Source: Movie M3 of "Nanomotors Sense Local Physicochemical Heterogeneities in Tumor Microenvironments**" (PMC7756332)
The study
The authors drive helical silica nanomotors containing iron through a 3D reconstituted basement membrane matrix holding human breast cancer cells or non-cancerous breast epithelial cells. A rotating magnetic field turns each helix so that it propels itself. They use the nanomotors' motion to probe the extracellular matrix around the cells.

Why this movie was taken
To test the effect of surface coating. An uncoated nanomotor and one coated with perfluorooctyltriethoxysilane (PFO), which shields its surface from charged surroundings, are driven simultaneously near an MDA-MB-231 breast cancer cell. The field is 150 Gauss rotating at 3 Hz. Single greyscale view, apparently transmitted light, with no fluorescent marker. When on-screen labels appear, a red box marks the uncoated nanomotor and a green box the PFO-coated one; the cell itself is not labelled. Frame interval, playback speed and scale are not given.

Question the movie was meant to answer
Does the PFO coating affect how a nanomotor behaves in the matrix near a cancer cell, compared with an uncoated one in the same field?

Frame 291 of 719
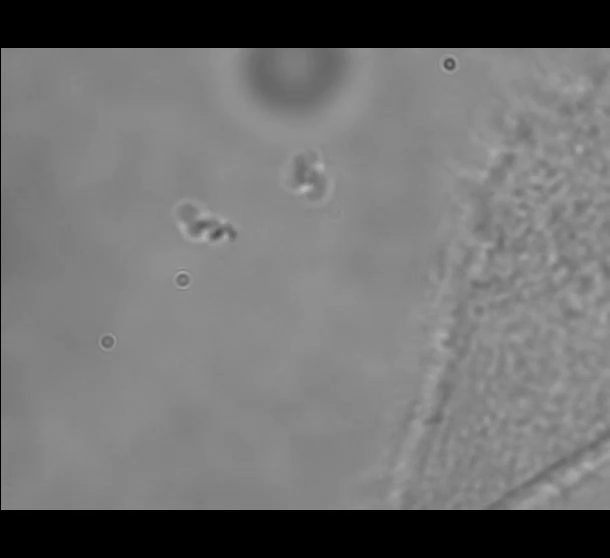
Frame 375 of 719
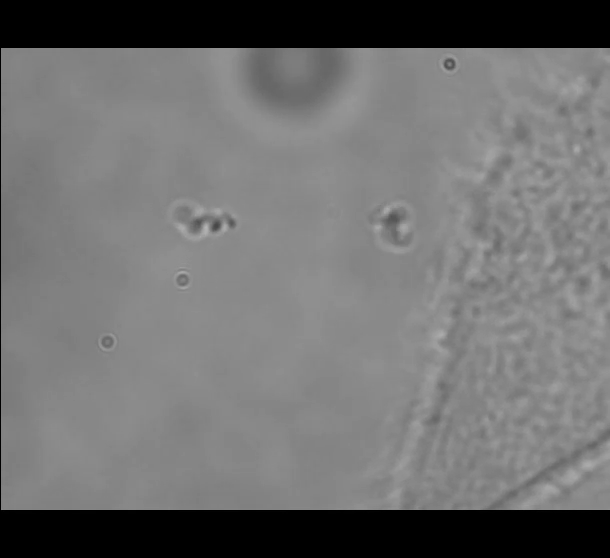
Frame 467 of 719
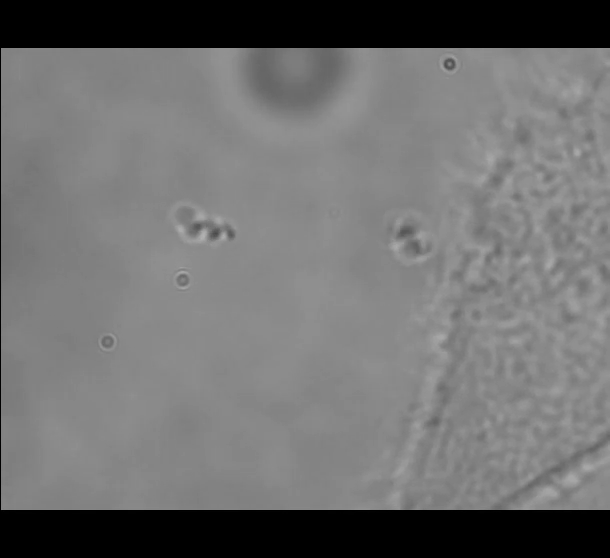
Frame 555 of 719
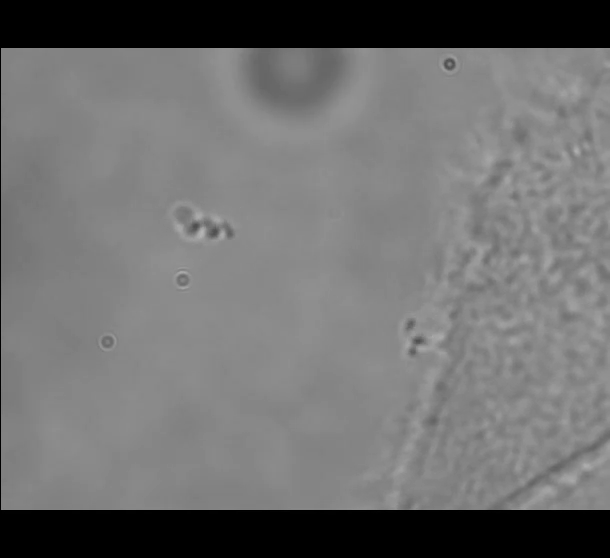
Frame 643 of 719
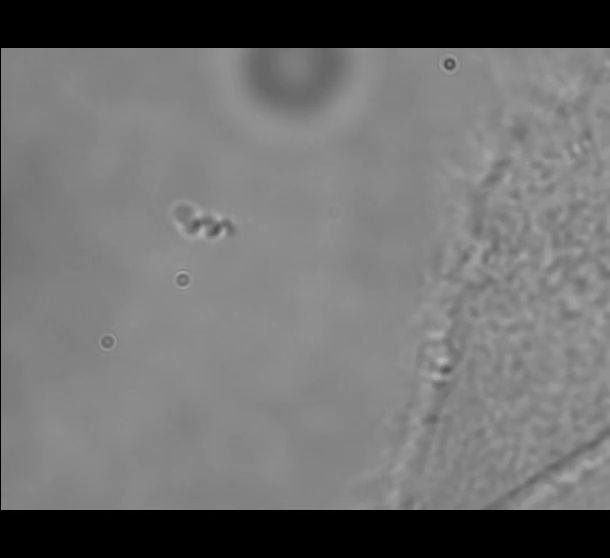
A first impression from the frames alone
The coated motor stops with a locked outline at a standoff from the cell, then leaves on a new heading. The outline is almost the same at frames 419, 434 and 449, while the bare helix takes opposite poses at 419, 434 and 449. The field was therefore still delivering torque. A helix that is freely rotating should keep changing its outline. When the coated motor turns again by frame 464, it no longer heads straight at the cell and instead travels down beside it. A stop followed by a turn, outside the visible margin, could mark an otherwise invisible pericellular layer (hyaluronan or other glycans, or cell-deposited matrix). Alternatives are a local snag, a field axis briefly aligned with the motor's moment, or operator steering. One event cannot separate these.

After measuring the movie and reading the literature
Coated nanomotor briefly stalls beside a cancer cell
In one movie, one magnetically spun helix with a non-stick coating froze once, for about five field turns and about 1.5 µm from a cancer cell's edge, while a second helix kept rocking; it then moved on, and the cause is unknown, most likely a brief local snag.

What cannot be tested comes first. There is one lock, of one coated motor, in one movie. No field log is given and no other movie contains a coated motor, so neither cause nor repetition can be settled.

The stop itself is real. From about frame 419 to 451 the PFO-coated helix keeps one outline and one place. Frame-to-frame correlation rises from 0.56 to 0.92, the only such run in 247 decoded frames, and advance falls from about 0.2 to about 0.02 µm per field turn. The bare helix rocks on with the same period and mean angle, so the field was on. About three views per turn rule out strobing. The outline does not turn, so quiet spinning about a vertical axis is unlikely.

I read this as a brief local snag, at 0.65. The supplement's magnetic moment implies that something resisted the torque; that is inference. Several results count against certainty. The bare helix shows no unusual change at onset, but a rather high change score at release (84-85th percentile). Its rocking amplitude falls from about 20 to 16 degrees during the lock, within its usual range, and one image component drifts. In frames 643-660 the bare helix goes nearly still while the coated one keeps changing, so it is an imperfect field monitor. Steering as sole cause stays at 0.22.

The proposed invisible layer is weakly supported, at 0.08. The motor's centre is 1.2-1.8 µm from the nearest rim, and its image edge nearly reaches the faint outer rim. In 105 other decoded frames, closer to the rim or over it, it never locked, though it may have passed in another plane. Being near the cell is itself no evidence: half of all randomly placed windows of that length lie 0-2 µm from the rim. The motor's heading was also changing before the lock.

The paper says coated motors stay unadhered close to cancer cells. Figure 2 and Figure S6 plot such tracks without time, so pauses are hidden. The source paper describes hold and release for uncoated motors. Bacteria in agar also stop, probably trapped, and leave on new headings (PMC12205082).

What remains as new is small: one coated motor paused for about five field turns, then got free. Many logged approaches, near and far from cells, coated and bare, would show whether it matters.

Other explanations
1) Field axis or amplitude changed by the operator as sole cause: 0.22. For: no log; release score and slow changes above; in 643-660 the bare helix itself goes nearly still (SD 3.8 deg, correlation 0.90) while the coated one still changes (0.68), so the bare helix is an imperfect field monitor. My change test is also weak: it peaks at 627-633 and 669-675, but scores only the 69th and 75th percentile at 641 and 661. Against: no unusual step at onset; amplitude and mean angle stay in their usual range.
2) Continuous pericellular layer (hyaluronan, sialylated matrix): 0.08. For: a lock 1.2-1.8 µm from a cancer cell. Against: 1 lock, then 0 of 105 frames locked closer in or over the rim; passage in another plane is not excluded. Nearness itself is no evidence: 50% of randomly placed 17-frame windows have a median distance of 0-2 µm, because the motor spent much of the movie there. No stop far away either (0 locks in 73 frames beyond 3 µm), but one event cannot separate these.
3) Spinning about a near-vertical axis with unchanged outline: 0.04. Against: bright patches do not turn through five cycles.
4) Splice, repeats or strobing: 0.01. Against: the bare helix moves normally in the same frames.

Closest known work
PMC7756332 (source, opened): uncoated helices adhere in cancer-proximal matrix and some detach when the field is raised by 50-100 G. Same: hold and release near a cancer cell. Differs: here the motor is coated, and no field rise is seen. PMC12205082 (opened): Pseudomonas putida in agar alternates runs with immobile phases, the longer ones ascribed to mechanical trapping, and leaves in a new direction. Same: stop, then new heading, in a gel. Differs: a self-propelled bacterium, no animal cell, no imposed torque. PMC7914570 (search hit only, not opened): hyaluronan coat of MDA-MB-231, no motors. Nine searches in all (36-39 cover eight; no further search was run after a check, so the total is eight) found no timed pause of a PFO-coated helix; they cover titles and abstracts of open papers only. Left as new: one timed pause of one coated motor.

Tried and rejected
First tracker lost the coated motor; its coated track is not used, and a local tracker replaced it. Bare-helix change test: nothing unusual at onset, rather high at release, and it only partly marks the known 643-660 change. Visible filament or moved surroundings: none resolved. Rocking at the field period in the lock: peaks at 20, 11.8 and 9.5 frames, not 6.3, with only 14 samples. Nearness by chance: 50% of windows, so proximity is not evidence. Rim distance depends on threshold. Lock score in M1: fails as a test because of background. Clustering of stop distances: impossible with 1 lock.

